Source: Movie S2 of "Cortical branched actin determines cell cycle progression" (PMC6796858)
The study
The authors work with MCF10A cells, an immortalised, non-transformed human breast epithelial line. They perturb the Arp2/3 complex, which polymerises branched actin, and its regulators, and examine cell protrusions, migration and the cell cycle.

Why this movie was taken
It compares random migration of single cells after RNAi depletion of different Arp2/3 subunits. ARPC2 is encoded by a single gene; ARPC1A and ARPC1B are two paralogous versions of another subunit. Four panels, labelled in the frames: esiCtrl (control, top left), esiARPC2 (top right), esiARPC1A (bottom left), esiARPC1B (bottom right). Transmitted-light images that look like phase contrast, with no fluorescent marker; the methods give a 20x air objective. The white line present in each panel by the last frame appears to be the track of one cell. The printed clock runs from 0 to 605 min, one image every 5 min. A scale bar is drawn at bottom right, but its length is not given in the available text.

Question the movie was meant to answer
Does depleting ARPC2, ARPC1A or ARPC1B change how single cells migrate, in particular how persistently they keep their direction, compared with control cells?

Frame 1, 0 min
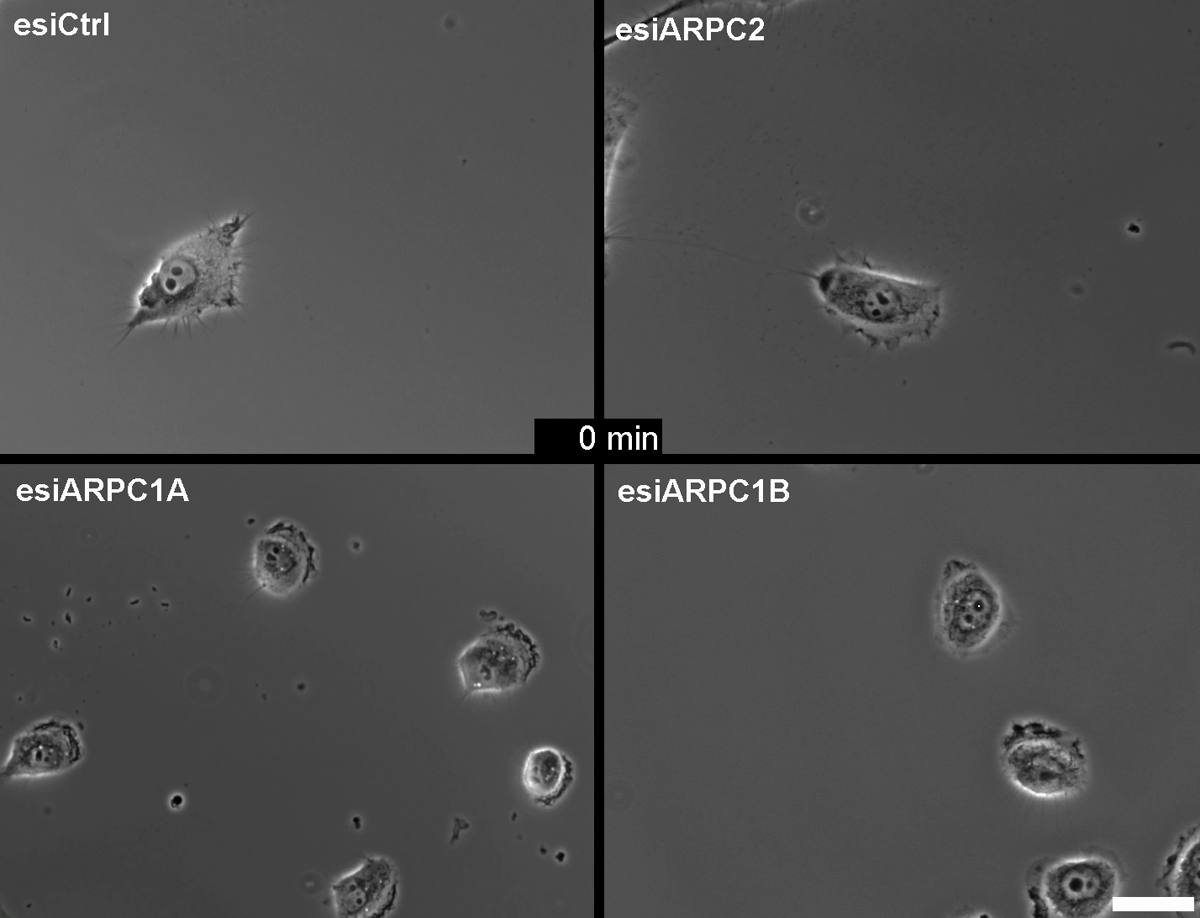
Single MCF10A breast epithelial cells, without the neighbours they would contact in an epithelium, crawl by pushing out a front, adhering to the substrate and pulling the rear in. From other work, the Arp2/3 complex nucleates branched actin that drives the flat lamellipodium, and feedback from that network helps keep the front in one place, so the cell holds its course. ARPC2 is a core subunit with no paralogue, so its depletion should impair every form of the complex. ARPC1A and ARPC1B are alternatives, so losing one changes which complexes remain, and the movie asks whether that alters directional persistence.

At the start, the cells are spread and many already look polarised. The control cell has a broad, spiky margin opposite a tapered end, probably its rear. The ARPC2-depleted cell has a jagged edge of short, pointed protrusions and a long thin fibre from its narrow end, perhaps a retraction fibre; the spikes fit weak lamellipodia, but the control has some too. Several ARPC1A-depleted cells carry a dark, ruffled crescent along one side, so they can still build a lamellipodium-like front. ARPC1B-depleted cells are compact, at least one with a similar ruffled edge. Phase contrast shows shape, not actin or knockdown level, and a still frame cannot reveal persistence.

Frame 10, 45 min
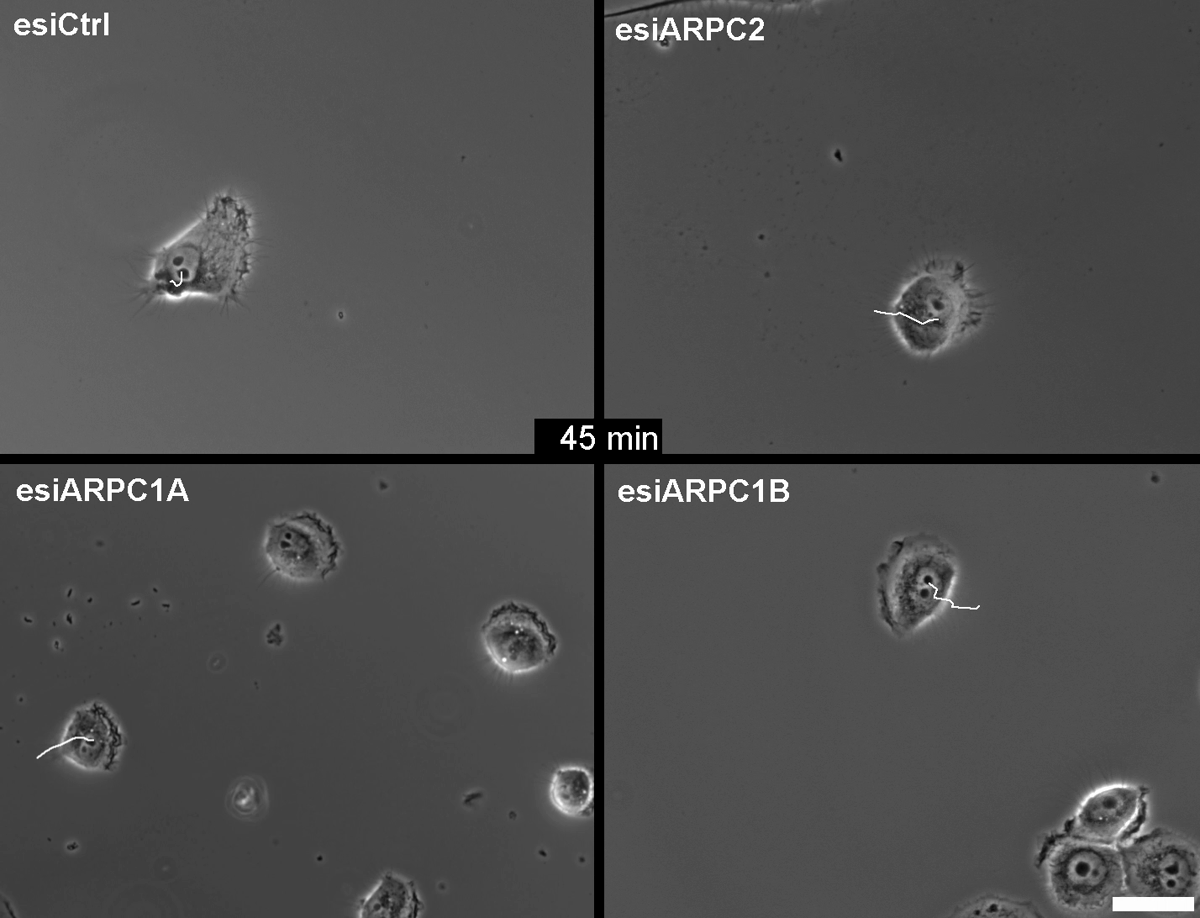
Three of the four tracked cells have begun to travel, and they differ mainly in how well they keep one front. The ARPC1A-depleted cell pulled in its tapered rear within about 10 min and followed its ruffled crescent along a smooth, gently curving path, so its remaining complexes, presumably ARPC1B-containing, probably still sustain a steady front. The ARPC1B-depleted cell protruded almost all round at 15 min, then from changing sectors, and its track is kinked. Its neighbour's front swung from one side to another before the cell met two others, so contact may now steer it.

The ARPC2-depleted cell lost its long fibre and rounded up, making much of its advance early, as if rear release helped carry the body forward; its new front is still spiky. The fibre had pointed toward a neighbour that has since left view, so it may have been a tether between them. The control cell widened its ruffled front and shortened its tail, but its nucleus barely moved. Forty-five minutes is too short to judge persistence.

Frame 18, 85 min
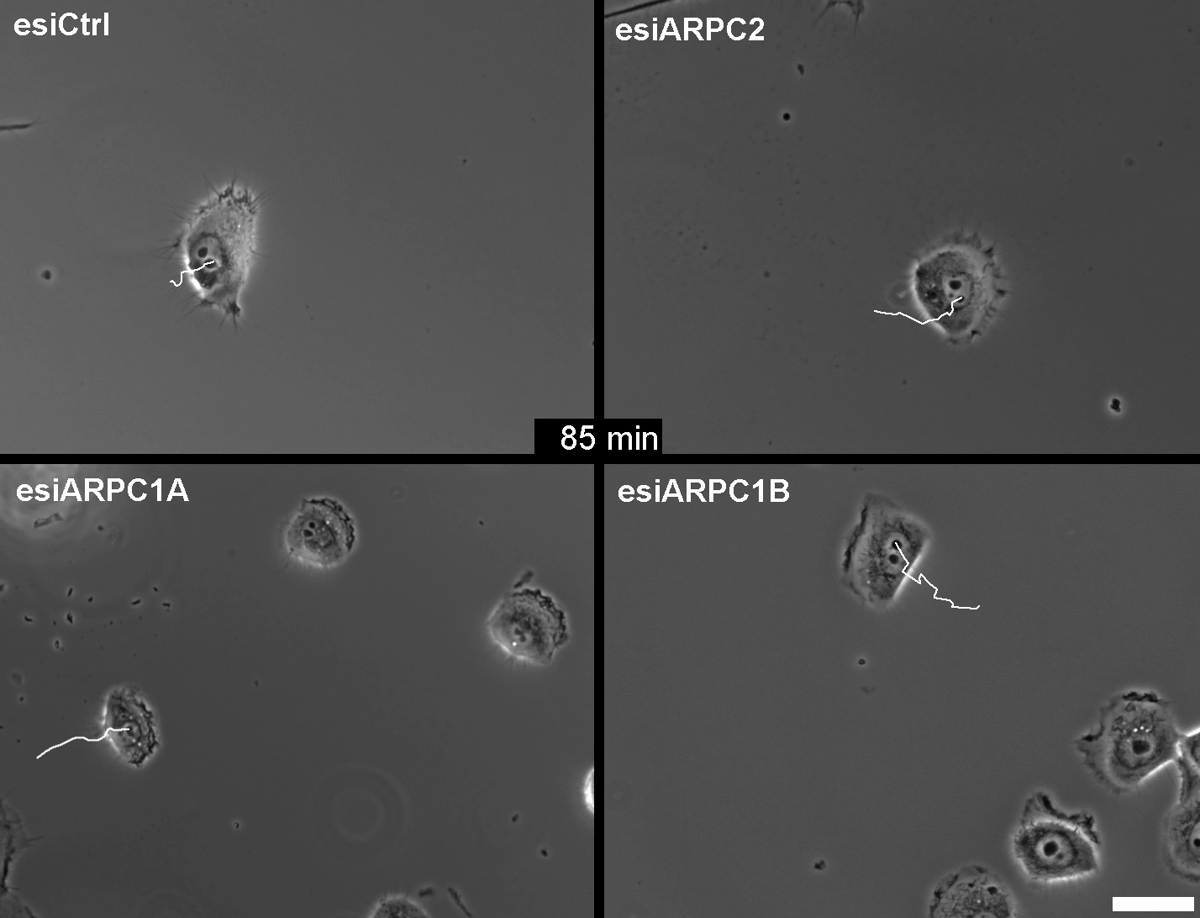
The cells now differ in how they settle competition between protrusions. The control cell finally pulled in its tapered rear and its nucleus followed the broad front, but by 80–85 min it had stretched out a second narrow process opposite its ruffled end, so control cells too can waver. The ARPC2-depleted cell pushed out a broad lobe from its rear flank at 65–70 min, withdrew it by 80 min and turned with little net progress. Residual Arp2/3, or formins, might support such short-lived protrusions.

The ARPC1A-depleted cell still follows one ruffled crescent, with a brief tilt near 60–65 min. The ARPC1B-depleted cell mostly held its leading side, despite spreading almost all round at 70 min; some kinks in its track may be nuclear wobble or tracking error rather than steering. Its clustered neighbours came apart: one broke free by 60 min, and another, still attached, ruffled away from its remaining contact, resembling contact inhibition of locomotion.

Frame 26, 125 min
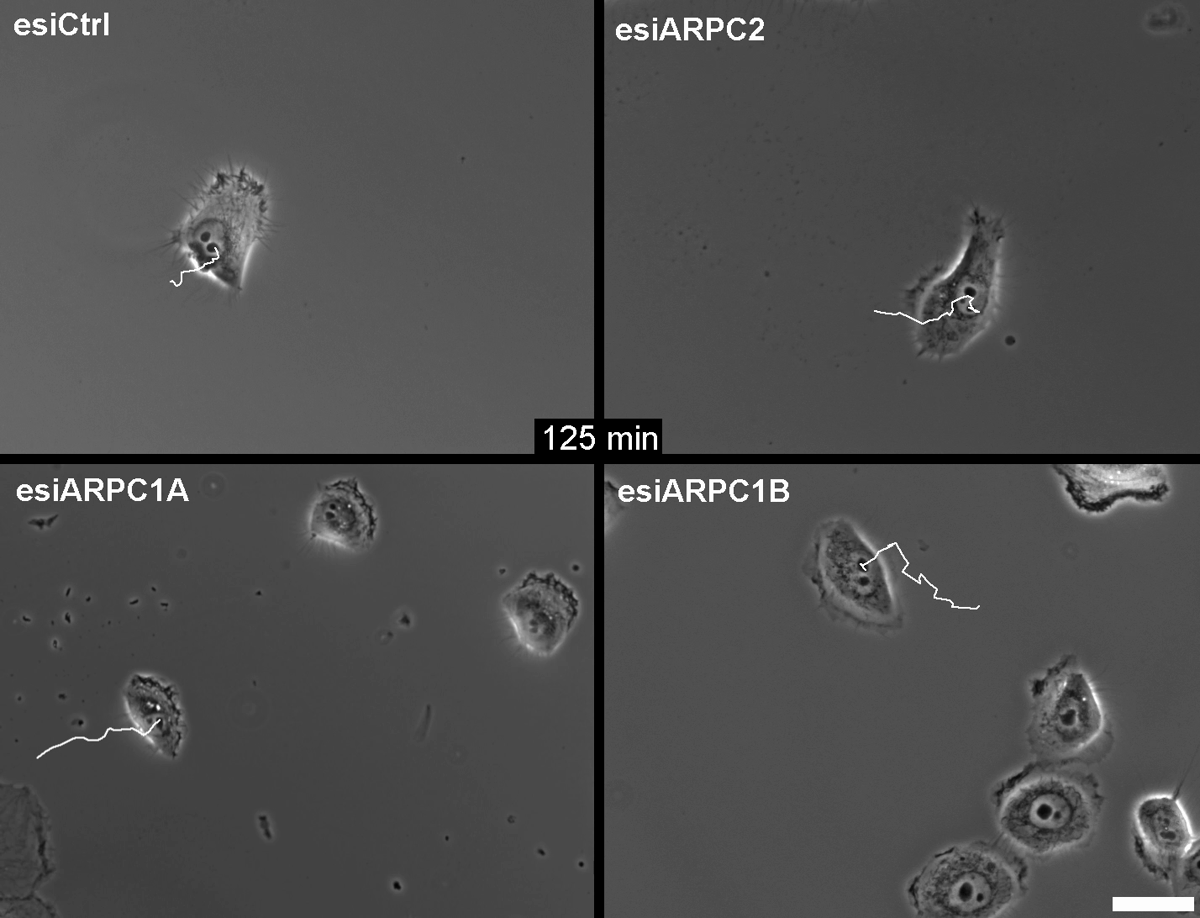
Tension between opposing adhesions now shapes several cells, and the outcome depends on which end lets go. The control cell stayed stretched between its two active ends until about 110 min; by 120 min the lesser one had become a tapered tail. Its broad ruffled front won, but the nucleus has barely advanced. The ARPC2-depleted cell went the other way: from 100 min it drew out a narrow process opposite its broader end, its flank between them became concave, probably under actomyosin tension, and its track hooked back.

The ARPC1A-depleted cell keeps its crescent and course, somewhat more slowly. The ARPC1B-depleted cell spread nearly all round at 100 min, then re-formed a front with a straight rear and bent its path, so it recovers polarity without fully keeping its heading. Its attached neighbour thinned its contact into a tether that parted between 110 and 120 min; the cell then contracted, still ruffling on the far side. Another ARPC1B-depleted cell entering view carries a thick ruffled margin, so ruffling survives this depletion.

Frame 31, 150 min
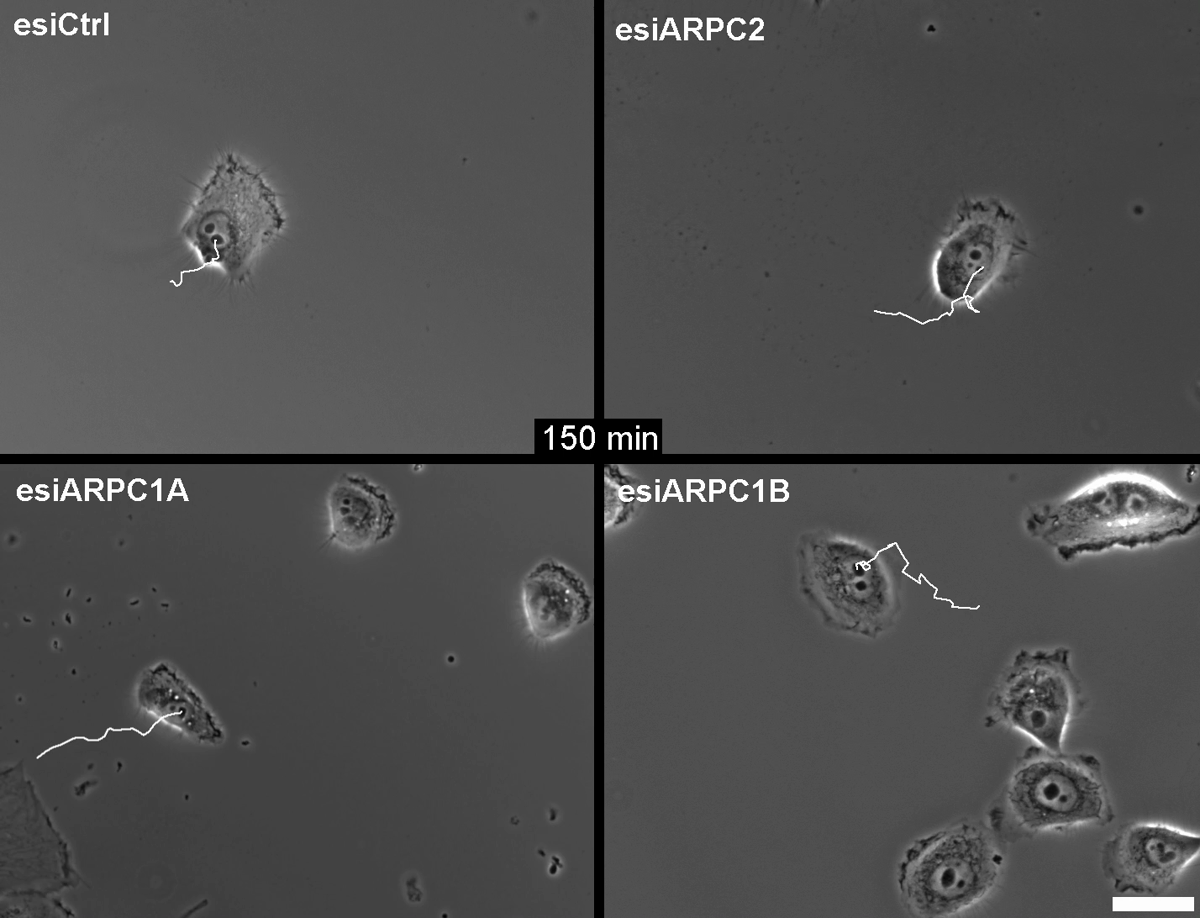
The ARPC2-depleted cell settles its tug-of-war in favour of the narrow process. The broader end gave way from about 140 min, leaving a smooth, rounded rear, and the nucleus moved toward the process, now widened into a ruffled front. So this cell can still re-form a front, perhaps with residual Arp2/3, but only after reversing course. The control cell's front spread into a wider fan while its nucleus crept along, so protrusion still outpaces translocation.

The ARPC1A-depleted cell keeps its ruffled side while stretching out sideways behind it. The tracked ARPC1B-depleted cell nearly stalls: it spread round much of its margin, straightened its rear at 140 min, then lost that asymmetry, and its track loops. Nearby, a cell touches its neighbour again and is drawn into a taper there while ruffling on the far side. The large ARPC1B-depleted cell entering view seems to have two nuclei, possibly from failed cytokinesis, and advances a broad ruffled front.

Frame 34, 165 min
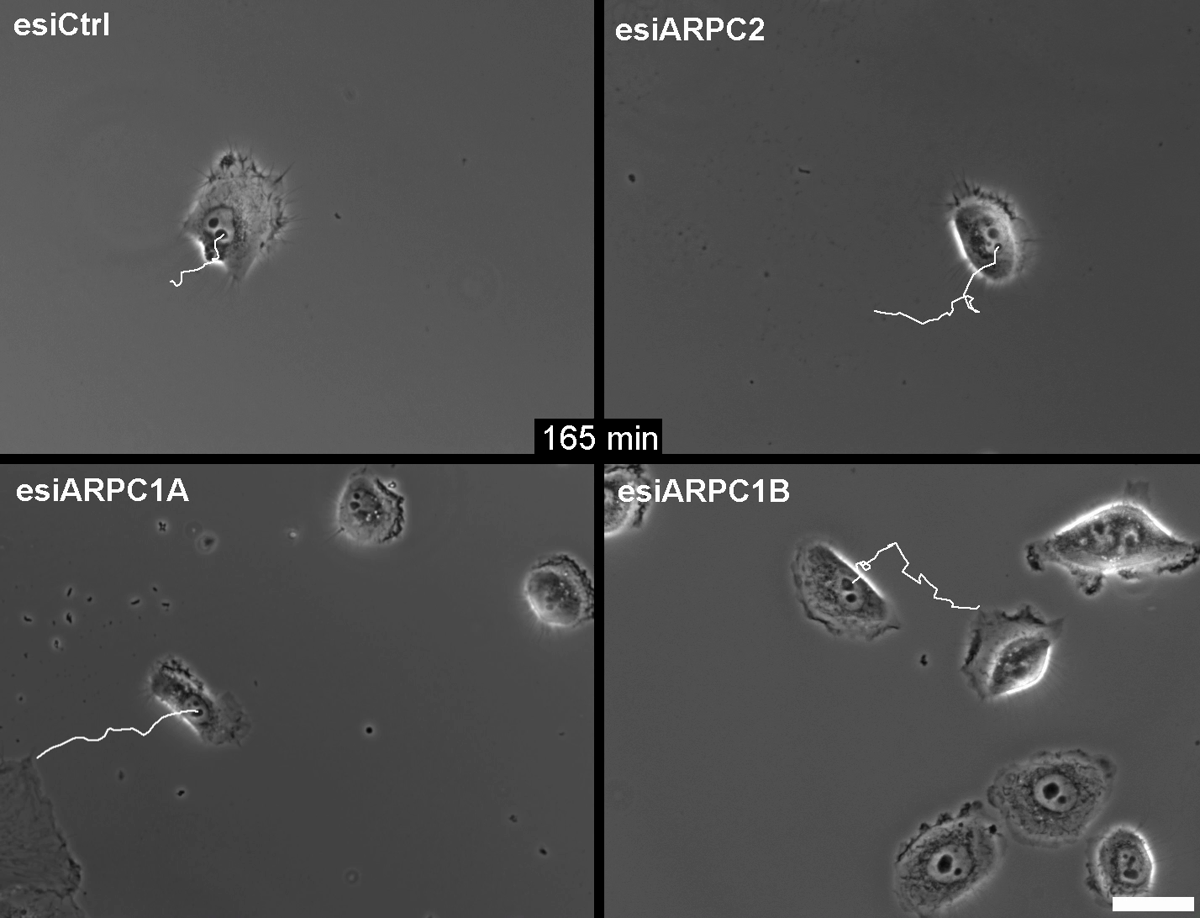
Release of a pinned rear now frees the front in two ARPC1B-depleted cells. The neighbour drawn into a taper parted from its partner by 155 min, its rear recoiling into a taut edge trailing thin retraction fibres. It then spread a broad lamella away from the old contact while the partner spread into the gap, again resembling contact inhibition of locomotion. A cell at the field's edge also lost its taper and rounded up.

The binucleate cell does the reverse: its continuous ruffled front broke into separate lobes as the middle withdrew, and by 165 min its smooth rear put out a thin lamella. Tension between its two side tips probably helps split the front. The tracked ARPC1B-depleted cell again resolves all-round spreading into a straight rear and opposite front.

The ARPC2-depleted cell's smooth rear shifted to its flank, bending its path, with its front still spiky. The ARPC1A-depleted cell holds course, extending a thin lamella from one end of its front. The control cell keeps its fan but hardly advances.

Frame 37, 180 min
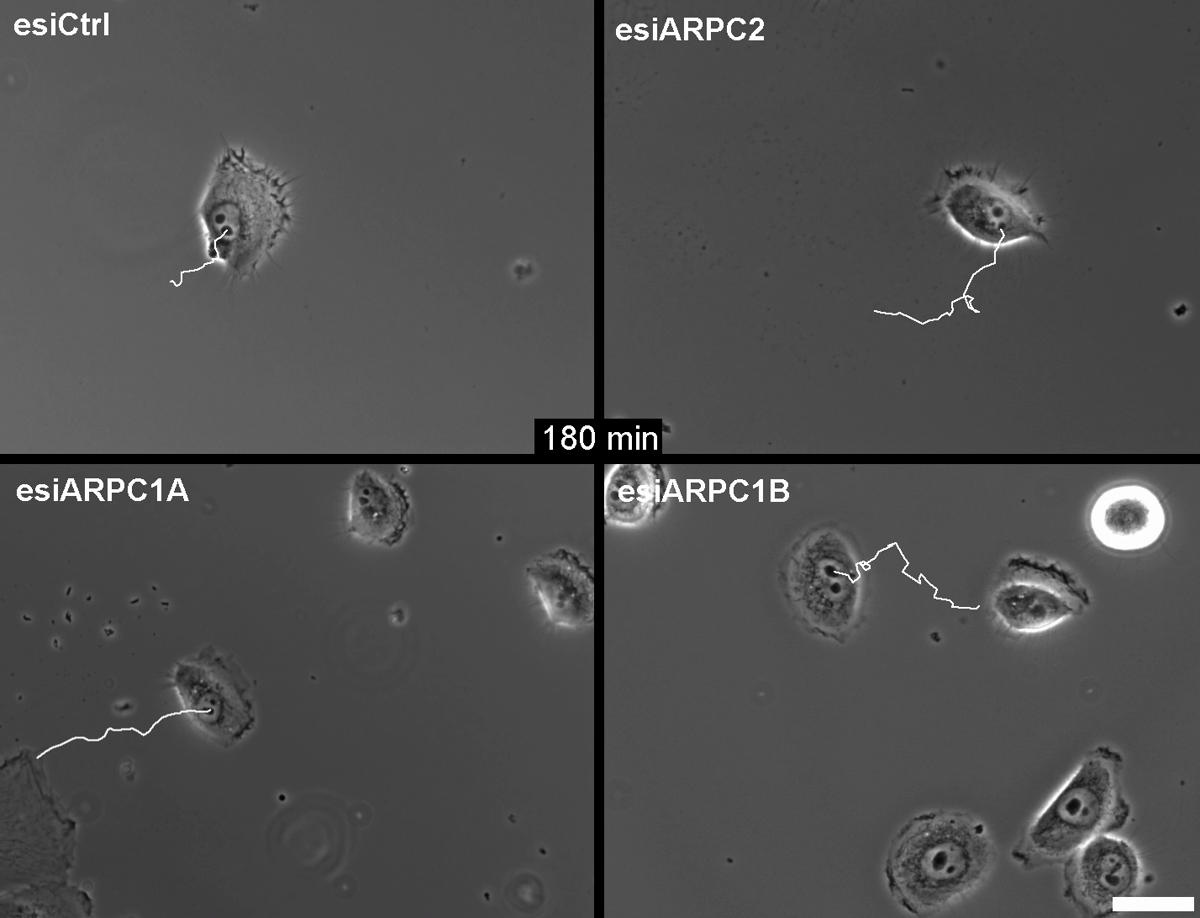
The large ARPC1B-depleted cell abandons migration and rounds up, most likely to enter mitosis. Within 5 min it had pulled in its lobes and rear lamella, and by 175 min it was a smooth, highly refractile ball with fine retraction fibres still anchoring it. In other adherent cells, mitotic rounding combines adhesion disassembly with cortical actomyosin tension and swelling. Detachment or early death could look similar, but it shows no blebbing; division would decide. The front splitting I put down to side-to-side tension may instead have been early pre-mitotic retraction.

Nearby, the ARPC1B-depleted cell freed from its taper swung its front round into one ruffled crescent, and another spread cell lost one margin between 175 and 180 min, gaining a straight rear while touching a neighbour. The tracked cell resumes slow travel.

The ARPC2-depleted cell's smooth rear rotated again, now facing away from its spiky margin. The ARPC1A-depleted cell's lamella broadened along its forward side. The control nucleus barely moves, though its rear edge straightened.

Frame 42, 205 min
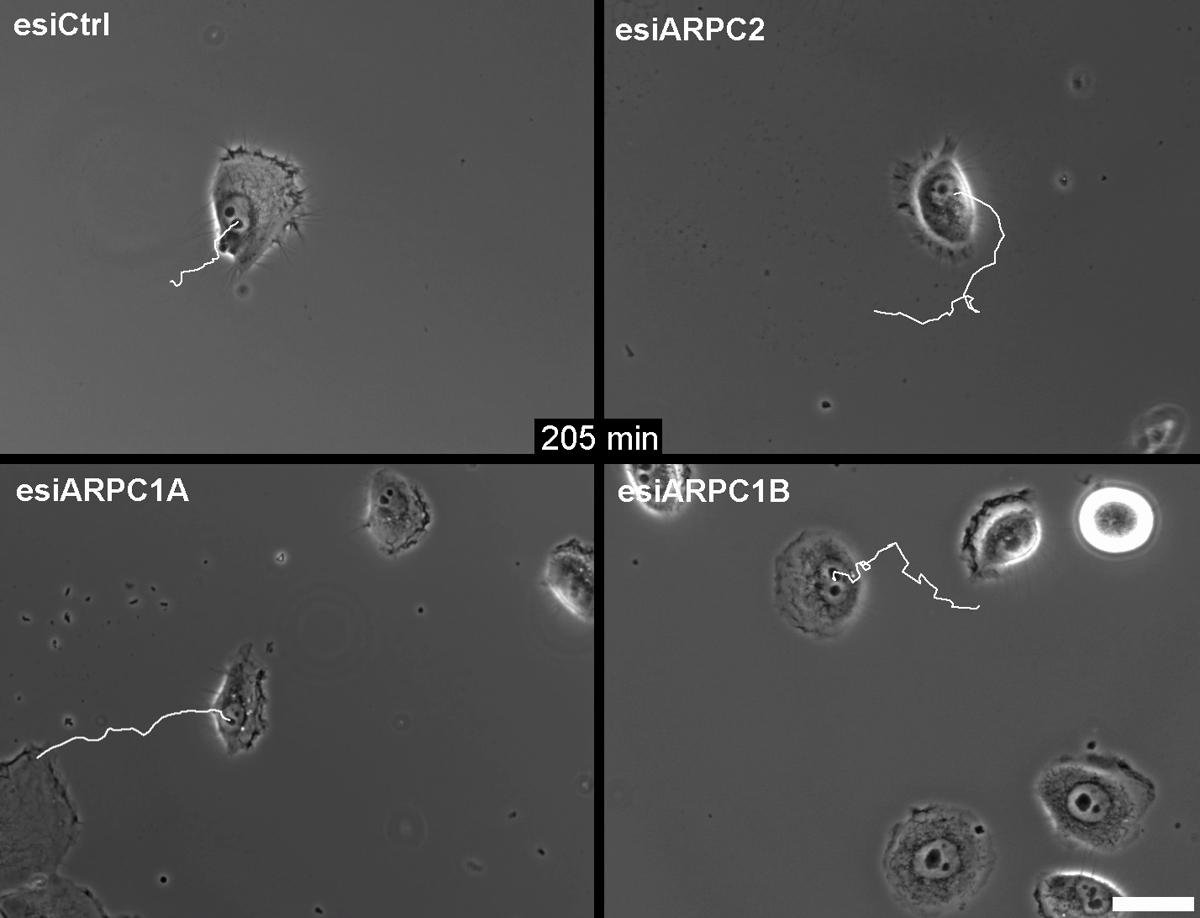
The ARPC2-depleted cell shows how moving the rear can steer a cell. As its side taper pulled in, the body briefly rounded, and by 195 min its smooth, probably contractile edge had swung from one flank to the next. The spiky margin shifted opposite and the nucleus followed, so the path became a smooth arc: steady travel without a fixed heading.

The freed ARPC1B-depleted cell travels quickly behind one ruffled crescent that tilts from side to side but never splits, whereas the tracked one nearly stalls, spread most of the way round. A third gained a straight rear at 190–195 min, then spread all round by 205 min. Polarity thus varies widely within this condition. Another pair stayed joined at a taut point until 200 min, then parted.

The ARPC1A-depleted cell slowed and narrowed as its lamella withdrew, stretching across its direction of travel. The control cell inched after its fan. The rounded ARPC1B-depleted cell stays smooth with no furrow, consistent with continuing mitosis but not proof.

